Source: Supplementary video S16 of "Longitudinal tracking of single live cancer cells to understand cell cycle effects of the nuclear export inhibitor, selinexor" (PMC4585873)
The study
The authors film single human HT1080 fibrosarcoma cells carrying fluorescent cell cycle indicators (FUCCI) and follow each one under drugs, chiefly selinexor, which binds exportin-1 and blocks nuclear export.

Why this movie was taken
It is one of several examples of non-synchronized cells given 1 µM selinexor and sorted by cell cycle phase at treatment; this cell was in G1-phase. The tracked cell is in the centre of the field; neighbours are also visible. Single panel: phase-contrast (grey) overlaid with two nuclear probes. Red (mKO2-hCdt1) marks G1-phase; green (mAG-hGeminin) marks S-phase, G2-phase and mitosis until it is degraded at anaphase; both together (orange to yellow) mark early S-phase. Frames are 10 min apart; the printed clock runs from 0 h to 40 h. That 0 h is the moment of drug addition is likely but not stated. No scale bar; the field is a 200 by 200 pixel crop.

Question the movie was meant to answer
What happens to the cell cycle state and fate of a cell treated with selinexor in G1-phase?

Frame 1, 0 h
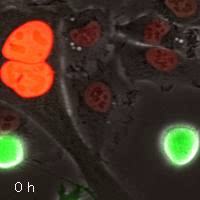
The centre cell is in G1-phase at the start: its oval nucleus holds a modest level of the hCdt1 probe and no visible geminin probe. The probe is excluded from several dark patches, most likely nucleoli, so the nucleus is intact and in interphase, inside a flat, spread cell.

The two probes read out opposing ubiquitin ligases. In G1, APC/C-Cdh1 destroys geminin while Cdt1 accumulates; at S-phase entry, SCF-Skp2 removes the Cdt1 probe and geminin builds up until anaphase. The modest hCdt1 signal would fit a cell fairly early in G1, since the probe accumulates with time, but one frame cannot settle that.

Neighbours show that the population is unsynchronized. Several have similar hCdt1-positive nuclei, while two rounded, phase-bright cells filled with geminin probe are probably in mitosis before anaphase. Beside the tracked cell, two very large, abutting nuclei loaded with hCdt1 probably belong to one binucleate, polyploid cell held long in G1.

Selinexor blocks exportin-1, which normally carries cargoes including p53, p21 and Rb-family regulators out of the nucleus. Their retention could restrain S-phase entry. The test is whether this cell stays hCdt1-positive, switches to geminin and divides, or dies; no drug effect can be judged yet.

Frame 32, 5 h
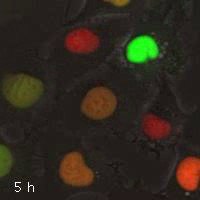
The tracked cell has reached the G1/S transition despite the drug. Its hCdt1 probe first rose over about 3 h, as expected while SCF-Skp2 is still inactive in G1. Geminin probe then rose above background from about 3 h while hCdt1 held level, turning the nucleus to the plainly double-positive, early-S state by 4 to 5 h. APC/C-Cdh1 is therefore probably shutting off, through rising CDK2 activity and Emi1, before the Cdt1 probe has been cleared. The nucleus also rounds up and grows by roughly half in area, which fits preparation for replication, although retained export cargo or flattening could contribute.

The two rounded, geminin-filled neighbours complete mitosis within the first hour. The one fully in view splits into two bodies by about 0.5 h, both lose geminin as APC/C becomes active, and flat cells with faint hCdt1 soon spread nearby. Cells already in mitosis at the start can therefore still divide.

Blocking exportin-1 did not hold the tracked cell in G1. It may already have been committed to S-phase, or retained p53 and p21 may not yet have built up enough. Neighbours vary: one lobed nucleus becomes double-positive in parallel, another loses hCdt1 as geminin rises, and two nearby nuclei show only hCdt1. The fading nucleolar patches partly reflect weaker phase contrast, so they are not firm evidence of nucleolar change.

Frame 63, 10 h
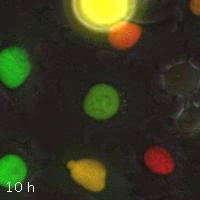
The tracked cell has moved out of early S-phase into the geminin-dominant part of the cycle, probably replicating its DNA. Geminin nearly triples over the 5 h, consistent with APC/C-Cdh1 remaining off, while SCF-Skp2 clears hCdt1 only gradually: the probe holds until about 7 h and still keeps about half its peak at 10 h. The nucleus stays round and intact and grows slightly. Retained export cargo has therefore not reversed the commitment to S-phase, although FUCCI cannot show how fast DNA is being copied.

The lobed neighbour's nucleus probably ruptures and reseals. A small protrusion forms at one pole at 6 h, and within 10 to 20 min its nuclear geminin falls by over half and its hCdt1 by up to half, as a haze of probe fills the cytoplasm without rounding or division. Both probes return to the nucleus by about 8 h, and the protrusion remains. In other HT1080 work, nuclear proteins leak through a torn envelope and are re-imported after repair (PMC5896979). Both probes then keep rising, so its hCdt1 clearance has not begun. Two G1 neighbours keep hCdt1 alone.

The strongly geminin-positive neighbour rounds up by about 9 h, with geminin filling the cell as expected after nuclear envelope breakdown. By 10 h, two dim adjacent cells lie in its place, its probable daughters after APC/C destroyed geminin. Mitosis is evidently still possible at this stage.

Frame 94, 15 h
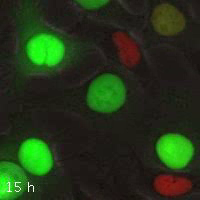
The tracked cell stays committed to the geminin-positive phase. SCF-Skp2 activity has cleared its last visible hCdt1 by about 13 h, while geminin rises by about a third and remains below that of its brightest neighbours. The two probes therefore overlapped for about 10 h, against about 2 to 2.5 h in this paper's untreated cell and in its cell given KPT-301, an analogue reported elsewhere as inactive (PMC5503625). That points to slow progress through early S-phase. The nucleus enlarges by roughly a fifth and stays intact, so the cell is in S or G2, which FUCCI cannot separate. It has not entered mitosis about 12 h after geminin began to rise, already a little longer than the 9 to 10.5 h of those two cells.

Neighbours show the machinery still works under drug. The lobed cell now loses hCdt1 and its nucleus becomes smooth, so its clearance was late rather than blocked. The cell above the tracked one also crosses into S-phase, its hCdt1 falling over several hours. The pair of dim cells flatten and regain hCdt1 from about 11 h, confirming that they are daughters with APC/C-Cdh1 active.

The most geminin-rich neighbour develops a nuclear cleft, possibly envelope infolding in late G2 or prophase.

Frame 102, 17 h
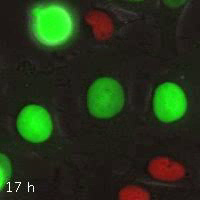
The tracked cell holds its geminin-positive state. Its nucleus stays intact, free of visible hCdt1 and little changed in size, with geminin only slightly higher, so APC/C-Cdh1 remains off. It shows no sign of mitosis, but S and G2 still cannot be told apart.

The cleft-bearing, geminin-rich neighbour enters mitosis. Its nucleus folds into a deep notch as the cell body draws in. Within about 20 min the cell is round and phase-bright, with geminin filling it, which indicates nuclear envelope breakdown. This supports the late G2 or prophase reading and suggests that CDK1 can still be activated under the drug. A small geminin-containing bulge on the rounded cell is probably a cortical bleb. Geminin remains high, so anaphase has not begun.

Two double-positive neighbours, the once-lobed cell and the one that was above the tracked cell, lose the last of their hCdt1 while keeping geminin. This ends a decline that lasted about 5 to 6 h in each, similar to the falling phase in the tracked cell. SCF-Skp2 therefore still works, but slowly in all three. Other neighbours keep hCdt1 alone, consistent with G1.

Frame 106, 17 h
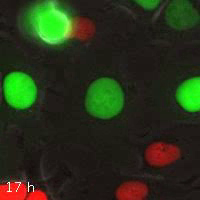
The neighbour that entered mitosis remains before anaphase about 40 min later. It stays round and full of geminin, so APC/C has not yet begun to destroy the probe detectably, and the spindle checkpoint is probably still active. Its geminin-containing bulge changes shape and position around the cell between time points. This supports a cortical bleb, where actomyosin pressure pushes cytoplasm through weak cortex, rather than a fixed structure. The blebs are large, but this interval alone shows neither mitotic arrest nor death.

The G1 cell beside it comes into contact or overlap, and its notched nucleus becomes rounder and smaller in outline. The double signal at their border is probably overlapping light rather than S-phase entry.

The tracked cell does not visibly change: its nucleus stays intact, with moderate geminin and no hCdt1. The two flanking geminin-positive cells move away from it with intact nuclei, so cells in S or G2 can still migrate under the drug.

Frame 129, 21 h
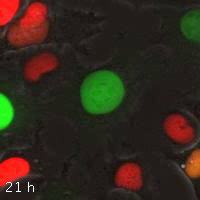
The tracked cell is still held before mitosis, with its nucleus growing again by about a quarter in area while geminin concentration stays similar and hCdt1 stays absent. APC/C-Cdh1 therefore remains off. About 18 h have passed since geminin began to rise, against about 9 to 10.5 h from geminin onset to mitosis in this paper's untreated and KPT-301-treated cells. A delay in S or G2 is now likely, perhaps from retained export cargo or replication stress; selinexor reduces DNA replication in HT1080 cells within 8 h (PMC5503625). Continued nuclear growth fits replication or accumulating nuclear protein, though flattening could contribute.

The mitotic neighbour divides. It elongates at about 18.3 h and is two touching, phase-bright spheres 10 min later, both losing geminin as APC/C is activated. Mitosis thus lasted about 1.8 h from envelope breakdown. One daughter flattens within about 20 min, and both gain hCdt1, as expected with APC/C-Cdh1 active. The other stays round and becomes more granular until it leaves near 20 h, so its survival is uncertain. A separate rounded, hCdt1-positive cell beyond the tracked one may be dying. The adjacent G1 cell separates and elongates again, keeping hCdt1 alone, which supports overlapping light as the cause of the earlier double signal.

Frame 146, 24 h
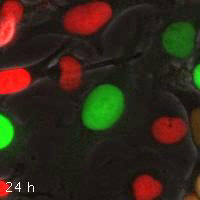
The tracked cell remains before mitosis, roughly 21 h after geminin began to rise, which strengthens the case for a prolonged S or G2. Geminin rises modestly and hCdt1 stays absent, so APC/C-Cdh1 is still off. Its nucleus stops enlarging, loses roughly a tenth of its outline area and changes from round to oval, perhaps because cell tension or crowding has changed. A brief dent just before 24 h smooths out without rounding or geminin spreading through the cell, so it was not mitotic entry like the cleft-bearing neighbour's. Crowding cells or their processes may have pressed on the nucleus.

G1 cells remain motile under the drug. A strongly hCdt1-positive neighbour travels toward the tracked cell, then turns away, its nucleus alternating between oval and elongated as it moves. The kidney-shaped G1 nucleus reorients beside it, probably through cytoskeletal forces, while both keep hCdt1 alone.

A granular, phase-rich body without clear probe appears near the geminin-positive cells on the far side, possibly the remains of a dead cell; its origin is not visible.

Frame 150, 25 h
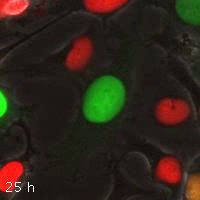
The tracked cell stays arrested or slowed before mitosis: over about 40 min its nucleus remains oval and intact, with steady geminin and no hCdt1. APC/C-Cdh1 is still off, and nothing resembles mitotic entry. So short an interval adds little to the case for a delay, and S and G2 still cannot be separated.

The change is at the cell borders. As the strongly hCdt1-positive G1 cell continues to withdraw, a thin lamella spreads into the space it leaves, apparently from the kidney-shaped G1 cell. The narrow gap beside that nucleus closes within about 10 min, while a phase-bright ridge, probably a ruffle or folded edge, flattens into a smooth border by 20 to 30 min. Actin-driven protrusion probably powers this, and it suggests the cytoskeleton remains dynamic under the drug. The kidney-shaped nucleus tilts and partly loses its indentation, perhaps as pressure from the retreating neighbour eases or cytoskeletal tension shifts, yet it keeps hCdt1 alone, so it remains in G1.

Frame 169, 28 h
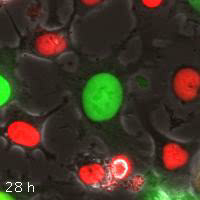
The tracked cell's nuclear envelope probably leaks briefly. At about 25.2 h nuclear geminin drops by roughly an eighth within 10 min while the faint geminin haze in its own cytoplasm doubles; both recover over about 40 min. Nuclear area is unchanged, the cell does not round, and another geminin-positive nucleus shows no such dip, so neither mitotic entry nor a change in illumination explains it. A small envelope rupture that reseals fits best, milder than the earlier one in the lobed cell. The cell still does not divide, about 25 h after geminin began to rise. By 28 h geminin is about a fifth higher than at 25 h and hCdt1 stays absent, so APC/C-Cdh1 remains off.

Another cell nearby is probably dying: a compact, phase-bright, hCdt1-positive body arrives by 27 h, and by 28 h granular hCdt1-bearing fragments lie around it, beside an intact G1 nucleus. This fits apoptosis, but neither its cell cycle history nor a role for the drug can be established. The adjacent phase-bright, diffuse geminin signal could be a mitotic or a dying cell. A granular geminin-bearing body touches down beside the tracked nucleus at 26 h, and a smaller geminin-containing body is then seen close by. It is perhaps debris or engulfed material; the nucleus shows no sign of shedding it.

G1 cells remain motile. The kidney-shaped neighbour leaves as another arrives, and the strongly hCdt1-positive cell reorients between spread neighbours, all without switching to geminin.

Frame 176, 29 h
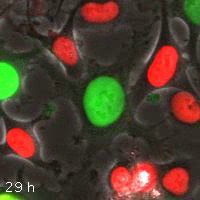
The tracked cell still holds before mitosis: its nucleus remains oval and intact, with steady geminin and no hCdt1, so APC/C-Cdh1 is still off. Another hour adds only slightly to the case for a prolonged S or G2.

G1 neighbours remain mobile. A strongly hCdt1-positive cell migrates into the gap beside the tracked cell, its nucleus tilting into line with the narrowing space between cell borders, probably under cytoskeletal and neighbour forces. The other G1 cell there raises a curved lamella, then draws away. The small geminin-containing body travels within that lamella, so it more likely belongs to this cell than to the tracked one. It may be engulfed debris or a compartment protected from APC/C.

The probably dying cell's phase-bright ring fills in as its hCdt1-bearing mass presses against, and moves with, the intact G1 nucleus. Corpse compaction and possible attachment or engulfment would fit, but internalization is unproven. The diffuse geminin-positive cell beside them is no longer in view, so its fate stays unresolved.

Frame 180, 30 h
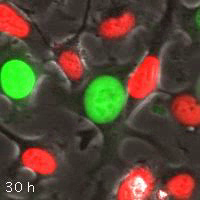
The tracked cell still holds in S or G2. Its nucleus stays intact with steady geminin and no hCdt1, so APC/C-Cdh1 remains off, but 40 min adds little to the case for a delay. The strongly geminin-positive neighbour moves closer, also with an intact nucleus.

The strongly hCdt1-positive G1 cell squeezes between its neighbours until its nucleus abuts the tracked one. The nucleus tilts for 20 to 30 min, then partly swings back, probably steered by cytoskeletal pull and confinement. A phase-bright edge, probably a ruffle or compressed border, marks the closing gap. Contact changes neither cell's FUCCI state.

Rounded, granular bodies with weak hCdt1 signal appear for only a frame or two at separate places, so they are probably detached dead cells drifting above the layer. Some cells have evidently died, although the drug's role is unproven. The corpse beside the G1 nucleus now overlaps it more closely, keeping engulfment possible. One small geminin-containing body stays within its G1 cell's lamella, supporting the earlier assignment.

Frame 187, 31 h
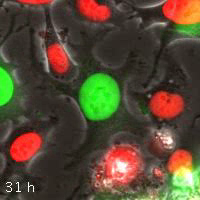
The tracked cell still holds in S or G2, now about 28 h after geminin began to rise. Its nucleus stays intact and similar in size, with geminin steady or slightly higher and no hCdt1, so APC/C-Cdh1 remains off and mitosis has not begun.

The strongly hCdt1-positive G1 cell reverses and leaves. Its nucleus elongates within about 30 min as it squeezes past the kidney-shaped G1 nucleus, probably compressed between neighbours, while its rear retracts and adjoining lamellae spread into the vacated channel. It then meets a geminin-positive cell. The double signal there is confined to their overlap, so it is probably overlapping light, not S-phase entry.

Death-like changes persist nearby. One granular, weakly hCdt1-positive body stays near the layer for about 40 min, so not all such bodies drift straight past. The corpse's phase-bright core now sits over the rounder G1 nucleus, with fragments around it; engulfment remains possible, but that cell may itself be dying. A bubbly, phase-bright, geminin-filled cell arrives beside another G1 nucleus, either dying or blebbing in mitosis.

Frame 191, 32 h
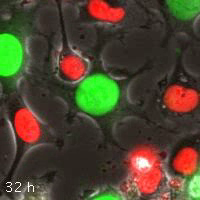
The tracked cell still holds in S or G2, with steady geminin, no hCdt1 and an intact nucleus, so APC/C-Cdh1 stays off. Its nucleus changes from oval to rounder without the cell rounding up, so this is not mitotic entry. A G1 neighbour crawls up to it over about 30 min, drawing out a thin rear tail. That cell's nucleus shortens from elongated to nearly round as its blunt front reaches the tracked cell, probably because confinement eases or the advance is blocked.

The corpse slides partly off the G1 nucleus beneath it, revealing an intact oval nucleus. This weakens the suggestion that this cell is itself dying, and argues against complete engulfment, although the two remain in contact. The strongly hCdt1-positive cell separates from its geminin-positive neighbour, whose nucleus shows geminin alone, supporting overlapping light there. Two bright hCdt1-bearing bodies each appear for a single time point, as expected of detached dead cells drifting past.

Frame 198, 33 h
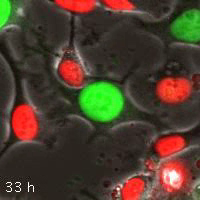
The tracked cell still holds in S or G2, now about 30 h after geminin began to rise. Geminin stays steady and hCdt1 absent in an intact, slightly oval nucleus, so APC/C-Cdh1 remains off. The tailed G1 cell stays pressed against it, neither cell changing FUCCI state.

The corpse finally parts from the G1 nucleus it overlapped, sliding gradually and then separating within about 10 min. This argues strongly against that cell having engulfed it. Meanwhile another G1 cell's nucleus turns and stretches from roundish to a flat-sided bar as it enters the narrowing channel between two lamellae, probably squeezed by neighbours.

The notched G1 nucleus, with vesicles clustered on its indented side, shows a faint patchy double signal. The small geminin-containing body overlapping it is likelier than S-phase entry.

Several rounded bodies drift through briefly, mostly hCdt1-bearing but one geminin-bearing. If they are dead cells, death is probably not confined to G1.

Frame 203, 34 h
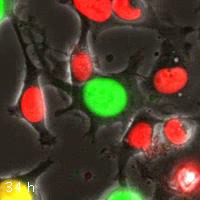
The tracked cell still holds in S or G2, about 31 h after geminin began to rise. Its nucleus stays intact, with steady geminin and no hCdt1, so APC/C-Cdh1 remains off and no mitotic rounding has begun.

Two G1 neighbours converge instead. The bar-shaped nucleus broadens as its cell leaves the narrow channel, probably because squeezing eases, while a granular G1 cell moves past the corpse and comes alongside within about 30 min. Vesicle-rich cytoplasm then lies between the two nuclei, and one nucleus becomes indented, perhaps pressed by vesicles. Both keep hCdt1 alone; contact does not establish fusion.

A large, bubbly, geminin-filled body crosses the notched G1 nucleus and is gone 10 min later, so it is probably a loosely attached or detached cell, dying or mitotic. That nucleus afterwards shows hCdt1 alone, and its earlier patchy geminin signal has gone, supporting overlap rather than S-phase entry. A strongly double-positive neighbour also arrives, consistent with early S-phase or delayed hCdt1 clearance.

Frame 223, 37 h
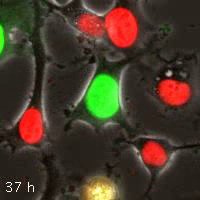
The tracked cell still holds in S or G2, about 34 h after geminin began to rise. Geminin has levelled off and stays high without hCdt1, so APC/C-Cdh1 remains off and the prolonged S or G2 grows harder to dismiss. Its nucleus narrows and lengthens, mainly in the last half hour, as the cell border draws in along both sides. The cell body does not round and geminin stays nuclear, so this is reshaping, probably by tension or crowding, rather than mitotic entry. A thin process, apparently its own, extends and then retracts.

The notched G1 cell spreads a broad lamella toward it while bright vesicles collect at the nuclear indentation. The paired G1 cells no longer lie together: one remains, its nucleus compact and no larger, which gives no support for fusion. The G1 cell formerly touching the tracked one withdraws, its hCdt1 becoming dim and speckled without geminin, perhaps from declining health.

The double-positive neighbour shifts toward hCdt1, opposite to normal S-phase progress: its geminin falls by more than half between 34 and 37 h while hCdt1 stays high. Geminin loss without visible mitosis is possible, but the cell is only partly in view. Rounded, probably dead bodies pass, carrying either or both probes.

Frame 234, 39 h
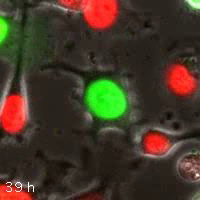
The tracked cell still holds in S or G2, now about 36 h after geminin began to rise: geminin stays nuclear, hCdt1 stays absent and APC/C-Cdh1 remains off. Its narrowed nucleus widens within about 30 to 40 min and stays round, with little change in area, as its flanking borders loosen into a star of thin, changing processes. The earlier narrowing was thus reversible deformation, probably set by adhesion and actomyosin tension. The cell also shifts away from the upper G1 pair, so it remains motile.

The small G1 cell below it polarizes from a three-pointed form. It loses two processes, keeps one long tail and raises an irregular, phase-bright edge at the opposite end, probably a ruffle or small blebs. Its nucleus flattens along this axis, with hCdt1 alone.

The speckled G1 cell persists without fragmenting, so its decline remains unproven. The double-positive rounded body leaves within about 20 min, as a detached dead cell would. A granular, weakly hCdt1-positive body and a phase-bright, geminin-positive cell, mitotic or dying, arrive late.

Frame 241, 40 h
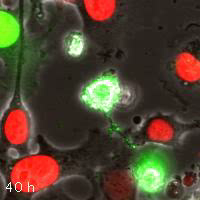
The tracked cell is now dying, most likely by apoptosis, about 36 h after geminin began to rise and without any visible division. Its processes pull in over about 20 min, leaving a tapered body with one trailing tail while geminin remains nuclear at 39.2 h. Within the next 10 min the cell shrinks, becomes phase-bright and knobbly, and it stays that way to 40 h, with geminin at its margin and in a tail that breaks into beads. Caspase-driven ROCK1 activation could power this blebbing, while nuclear breakdown releases the probe.

Mitotic entry would also spread geminin, but this cell turns ragged and angular rather than smoothly round. A brief, failed mitotic entry cannot be excluded. Geminin persists, so APC/C never visibly triggers anaphase. The earlier star of thin processes may therefore have been early retraction rather than simple loosening.

The granular body at its side could be its own bleb or drifting debris; a rounded, hCdt1-bearing body lay close by 10 min before it appeared. Several G1 neighbours stay intact. For this cell, selinexor exposure in G1 was followed by S-phase entry, prolonged S or G2, then death.

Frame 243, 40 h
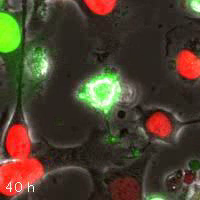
The tracked cell continues to die rather than divide. Over about 20 min its body stays shrunken, phase-bright and ragged, with one corner drawn into a geminin-filled point, so smooth mitotic rounding looks less likely, though a failed mitosis cannot be excluded. Its beaded tail separates into isolated geminin-containing clumps, probably as retraction and cytoskeletal breakdown leave adherent remnants behind. The body keeps its geminin, suggesting that the plasma membrane still largely holds and that APC/C has not cleared the probe; this fits apoptosis better than early lysis.

The granular body beside it stays put without clear geminin, so attached debris is now likelier than the cell's own bleb or freely drifting material.

The rounded geminin-positive neighbour moves off within 20 min, as a loosely attached mitotic or dying cell could. The small G1 cell it bordered becomes more angular with thin processes, and two other G1 cells come into contact, all keeping hCdt1 alone. Fates therefore differ under the same drug exposure.

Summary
FUCCI reports two opposing ubiquitin ligases: APC/C-Cdh1 destroys geminin in G1, and SCF-Skp2 clears the Cdt1 probe once S-phase begins. At 0 h the tracked cell was in G1, with modest hCdt1. Its hCdt1 rose for about 3 h, then geminin joined it, marking plain early S-phase by 4 to 5 h. hCdt1 was still at half its peak at 10 h and gone by about 13 h. Geminin kept accumulating until about 34 h, then levelled off. The nucleus grew until about 21 h and later deformed reversibly; at about 25 h it probably leaked geminin briefly into the cytoplasm and resealed. FUCCI cannot separate S from G2. At about 39.3 h, after its processes retracted, the cell became shrunken, phase-bright and ragged, leaving geminin-containing beads. This is probably apoptosis, about 36 h after geminin began to rise, without visible division. Neighbours differed: two mitotic cells lost geminin in the first hour, one visibly dividing, and others divided near 10 h and at 18.5 h. Several stayed hCdt1-positive and motile, and others apparently died.

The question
This cell, treated in G1, was not held there. It entered S-phase, spent roughly 36 h in S or G2, and died without visibly dividing. The movie answers clearly for its FUCCI sequence: hCdt1 alone at 0 h, both probes by 5 h, geminin alone at 17, 29 and 33 h, and a shrunken, ragged, geminin-filled body at 40 h. In this paper's untreated cell and its cell given KPT-301, an analogue reported elsewhere as inactive, geminin onset to mitosis took about 9 to 10.5 h, so a delay is clear. It fits reports that selinexor at least doubles S-phase length in some HT1080 cells, lowers DNA replication and raises DNA damage (PMC5503625). The wider question is answered only partly. S and G2 are not resolved, death lacks a caspase or membrane marker, and a brief failed mitosis just before death remains possible. With one treated cell, two comparison cells, and drug addition at 0 h only assumed, the death cannot be firmly attributed to selinexor.

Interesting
1. hCdt1 and geminin overlapped for about 10 h in the tracked cell, and hCdt1 took 5 to 6 h to fall in it and in two neighbours. The overlap lasted only about 2 to 2.5 h in the untreated and KPT-301-treated cells. Slow SCF-Skp2 activity or sluggish replication could explain this. The difference is fairly certain, the cause is not. EdU pulses with PCNA imaging, and Skp2 measurement, would test it.

2. Two nuclei probably ruptured and resealed in interphase: the lobed neighbour at 6 to 8 h, strongly, and the tracked cell at about 25 h, mildly. Exportin-1 normally keeps the repair protein CHMP7 out of the nucleus and helps restrict repair complexes to the rupture site (PMC12715200), so selinexor might alter repair. I am confident of the first leak, less of the second, and unsure of any drug role. An inert nuclear reporter with CHMP7 imaging, with and without drug, would test it.

3. G1 nuclei in the field brighten in hCdt1 nearly threefold between the first 3 h and 30 to 39 h, yet the cells keep migrating. They may be held long in G1 by retained p21 or p53, with motility spared. I am fairly sure of the brightening, but not of the arrest, because cells enter and leave the crop. Lineage tracking, p21 staining and drug washout would test it.

4. The double-positive neighbour lost more than half its geminin between 34 and 37 h without visible mitosis, while hCdt1 stayed high. APC/C-Cdh1 may have reactivated early, allowing mitotic skipping and perhaps polyploidy. I am unsure, because it was only partly in view. Wider-field imaging with a histone marker and DNA-content measurement would test it.

